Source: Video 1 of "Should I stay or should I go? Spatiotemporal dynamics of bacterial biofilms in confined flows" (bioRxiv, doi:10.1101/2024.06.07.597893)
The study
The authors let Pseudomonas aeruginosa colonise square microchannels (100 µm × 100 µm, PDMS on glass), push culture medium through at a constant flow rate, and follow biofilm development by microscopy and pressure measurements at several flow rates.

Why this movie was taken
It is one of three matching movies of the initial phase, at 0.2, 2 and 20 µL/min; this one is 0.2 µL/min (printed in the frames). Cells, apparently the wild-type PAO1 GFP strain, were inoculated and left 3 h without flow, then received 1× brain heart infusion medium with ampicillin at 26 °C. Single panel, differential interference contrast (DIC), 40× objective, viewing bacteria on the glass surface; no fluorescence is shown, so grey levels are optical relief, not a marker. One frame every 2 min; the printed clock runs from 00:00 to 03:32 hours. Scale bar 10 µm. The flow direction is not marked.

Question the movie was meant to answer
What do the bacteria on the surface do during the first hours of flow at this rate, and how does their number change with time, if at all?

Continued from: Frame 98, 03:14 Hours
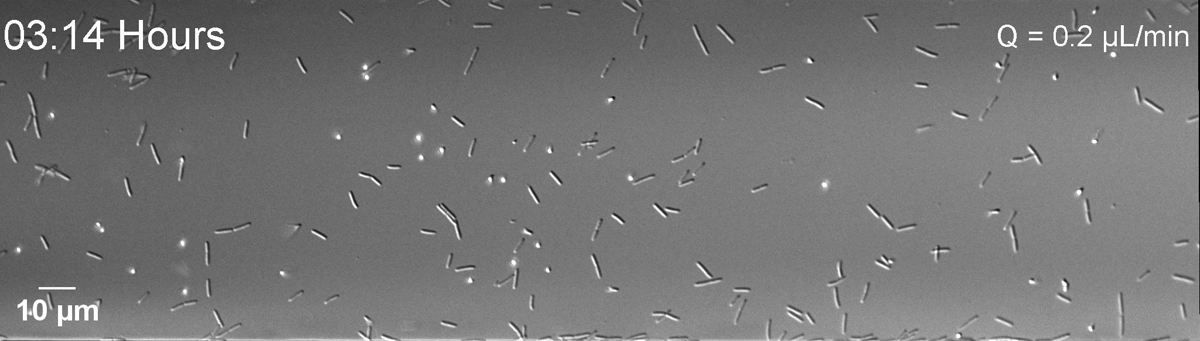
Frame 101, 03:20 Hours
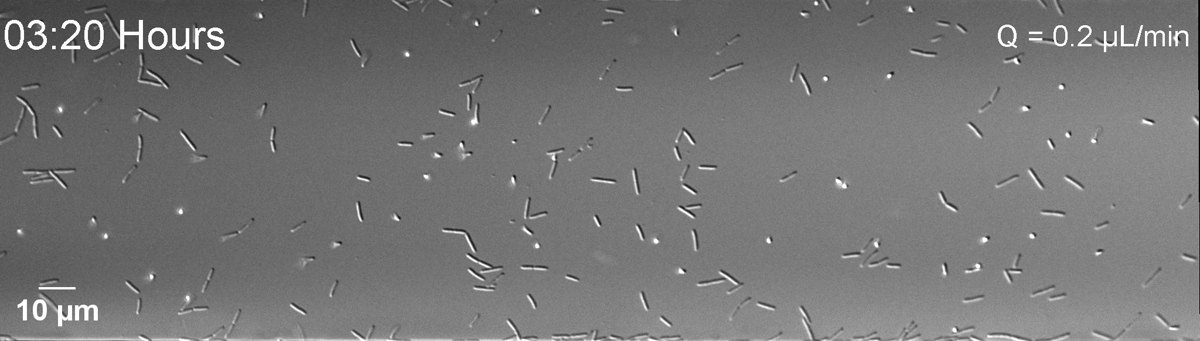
The surface cells are sliding out of contact as sisters stay joined, so linkage between sisters and grip on neighbours behave differently; roughly 205 rods are present. In a mid-view patch about 50 µm wide, two linked pairs lie side by side at 03:16. One slips along the other and clears it by 03:20, travelling roughly 12 µm in 4 min, mostly along its own axis, obliquely across the channel and probably upstream. Type IV pili can explain that path; flow cannot. The pair left behind stays joined but bends sharply at its junction, probably as each half is pulled differently.

Nearby, three linked pairs present at 03:18 have no convincing match by 03:20, so some probably detached. At least one was recent; the others may be arrivals or fanned cells that lay down.

Near the end of view, both crossed groups persist from 03:14 with their rods rearranged. Contact can thus last several minutes, though it has not yet built wider cover.

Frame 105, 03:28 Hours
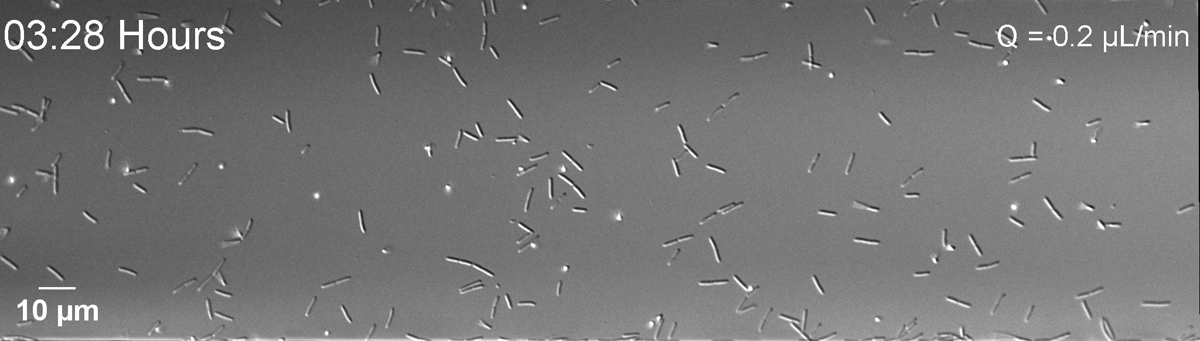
The surface cells are still growing and dividing, but their groups swap members rather than build up, even though the whole view now holds about 210 rods. In the 50 µm patch near one end of the view, one crossed group keeps its place from 03:20 while its partners change. A long rod in it pivots about its spot, lengthens from roughly 6.5 to 8 µm and shows a clear mid-cell constriction by 03:28, so it is probably completing division in place, though a change in tilt could add apparent length.

Another rod leaves that group at 03:22 and slides about 10 µm away from the end by 03:24, along its own axis and probably upstream. At over 2 µm/min it suggests strong type IV pili pulling.

The end-to-end file nearby now loosens. Its linked rods part between 03:24 and 03:26, as a constricted rod slides into the gap, perhaps helping separate them. Another linked pair, with an upright cell at its tip, holds from 03:24 to 03:28, so retention is local and brief.

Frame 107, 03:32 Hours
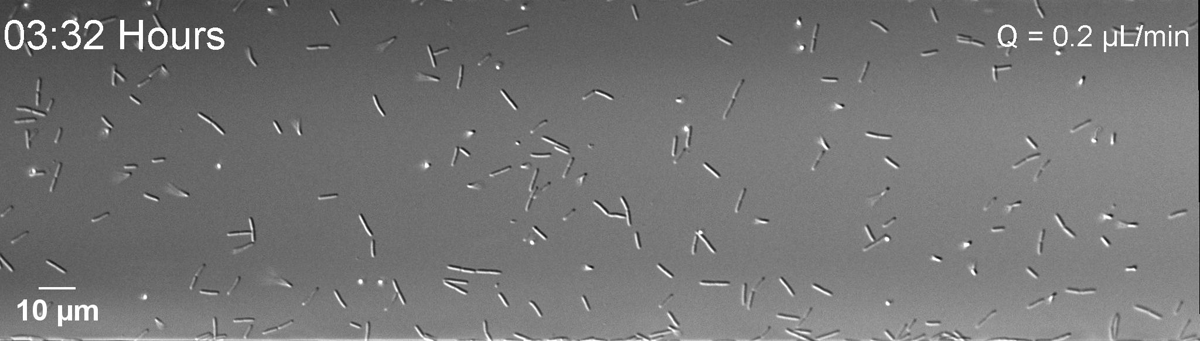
The surface cells still divide without building cover, ending the movie with roughly 215 rods. In the 50 µm patch near one end of the view, one long rod splits between 03:28 and 03:30 into two short sisters about 2 µm apart; by 03:32 the gap is near 4 µm. One sister holds its place while the other folds against a neighbour, so crawling alone probably separates them and both stay attached. A second linked pair also parts by 03:32, as the upright cell at its tip probably tips into a fan.

Grip varies locally. The constricted rod seen at 03:28 stays joined in place while its partners move off, and another pair pivots about 35° around an upright cell without letting go. The crossed group opens into separate rods and pairs.

Over 3.5 h at this flow rate, division and arrivals have outpaced detachment and crawling out of view only modestly: the population is about 1.7 times the founding one. The gain is scattered as single rods and short-lived groups, so lasting commitment to a biofilm has not begun on this surface.

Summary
*P. aeruginosa* forms an exchanging population on the glass. Growth and arrivals supply cells, and crawling and detachment redistribute or remove them. At 00:00 the rods are mostly single, with two side-by-side groups; one had spread apart by 00:12, and the other became a raft that loosened by 00:56 and had largely dispersed by 01:52. Division was visible throughout, including three apparent divisions between 01:54 and 02:04, but sisters usually parted within minutes. Rods crawled at about 1–2 µm/min, often across the channel or in opposite directions, which points to type IV pili (not visible in DIC) rather than flow. Some cells held on by one pole, with free ends mostly trailing the same way from at least 01:24, probably downstream. Clusters at 02:34, 03:14 and 03:28 kept swapping members, and no lasting microcolony formed.

Exchange also speeds up. Between consecutive frames, about 45% of isolated rods can be matched to a rod close by in the first third of the movie, but about 26% in the last third (chance matching is about 3%), and the matched rods move roughly twice as far.

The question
The bacteria divide, crawl, pivot, tip up and down, arrive and leave. Their number rises about 1.7-fold in 3.5 h: roughly 125 at 00:00, 140 to 150 from 00:56 to 01:52, 190 at 02:42 and 215 at 03:32. The rise is not steady: a small early gain, a plateau of about an hour, then a slow climb. Counts are good to about a tenth, with touching cells and the crowded side wall uncertain.

The matching movies show that more retention is possible. The surface occupied by cells grows about 2.1-fold here, against about 4-fold at 2 µL/min and 3-fold at 20 µL/min. Both of those end with persistent dense groups, have fewer upright cells, and keep more rods in place from frame to frame. At this low flow, loss or dispersal therefore takes a larger share of the supply, though there is one channel per rate. In other work on PAO1, divisions outnumbered detachments about two to one (PMC7042694). Sampling every 2 min cannot cleanly separate detachment from crawling, or arrival from division.

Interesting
1. Cells even out along the channel. The sparsest third rises from about 27 to 67 rods while the densest rises from about 58 to 78, so every part gains but the emptiest gains most. Crawling, release and reattachment, or uneven arrival could explain it. Fairly sure. Test: automated counts by position, with a pilus mutant (Δ*pilA*).

2. Upright cells become commoner. Bright round spots rise from about 14 per frame at the start to about 30–35 between 02:00 and 03:00, faster than the cells themselves. Growing pilus activity might raise them, since they stay few at higher flow, yet some tipped back flat and one stayed upright for about 12 min, so the posture need not mean release. Moderate confidence, since some spots may be partly lifted rods. Test: faster imaging with focus control, in wild type and pilus and flagellum mutants.

3. Linked pairs crawl before separating, and crawling may lean upstream late. In the last third, 62% of the 279 frame-to-frame moves over 1.5 µm head away from the end toward which fans trail, against 44% and 49% earlier. Twitching upstream is known under flow and is modelled as strongest near 0.1 Pa (PMC6787227), above the 0.02 Pa here. Fairly sure of crawling, only moderately of the bias. Test: mark flow direction, image every few seconds, label pili and track lineages.

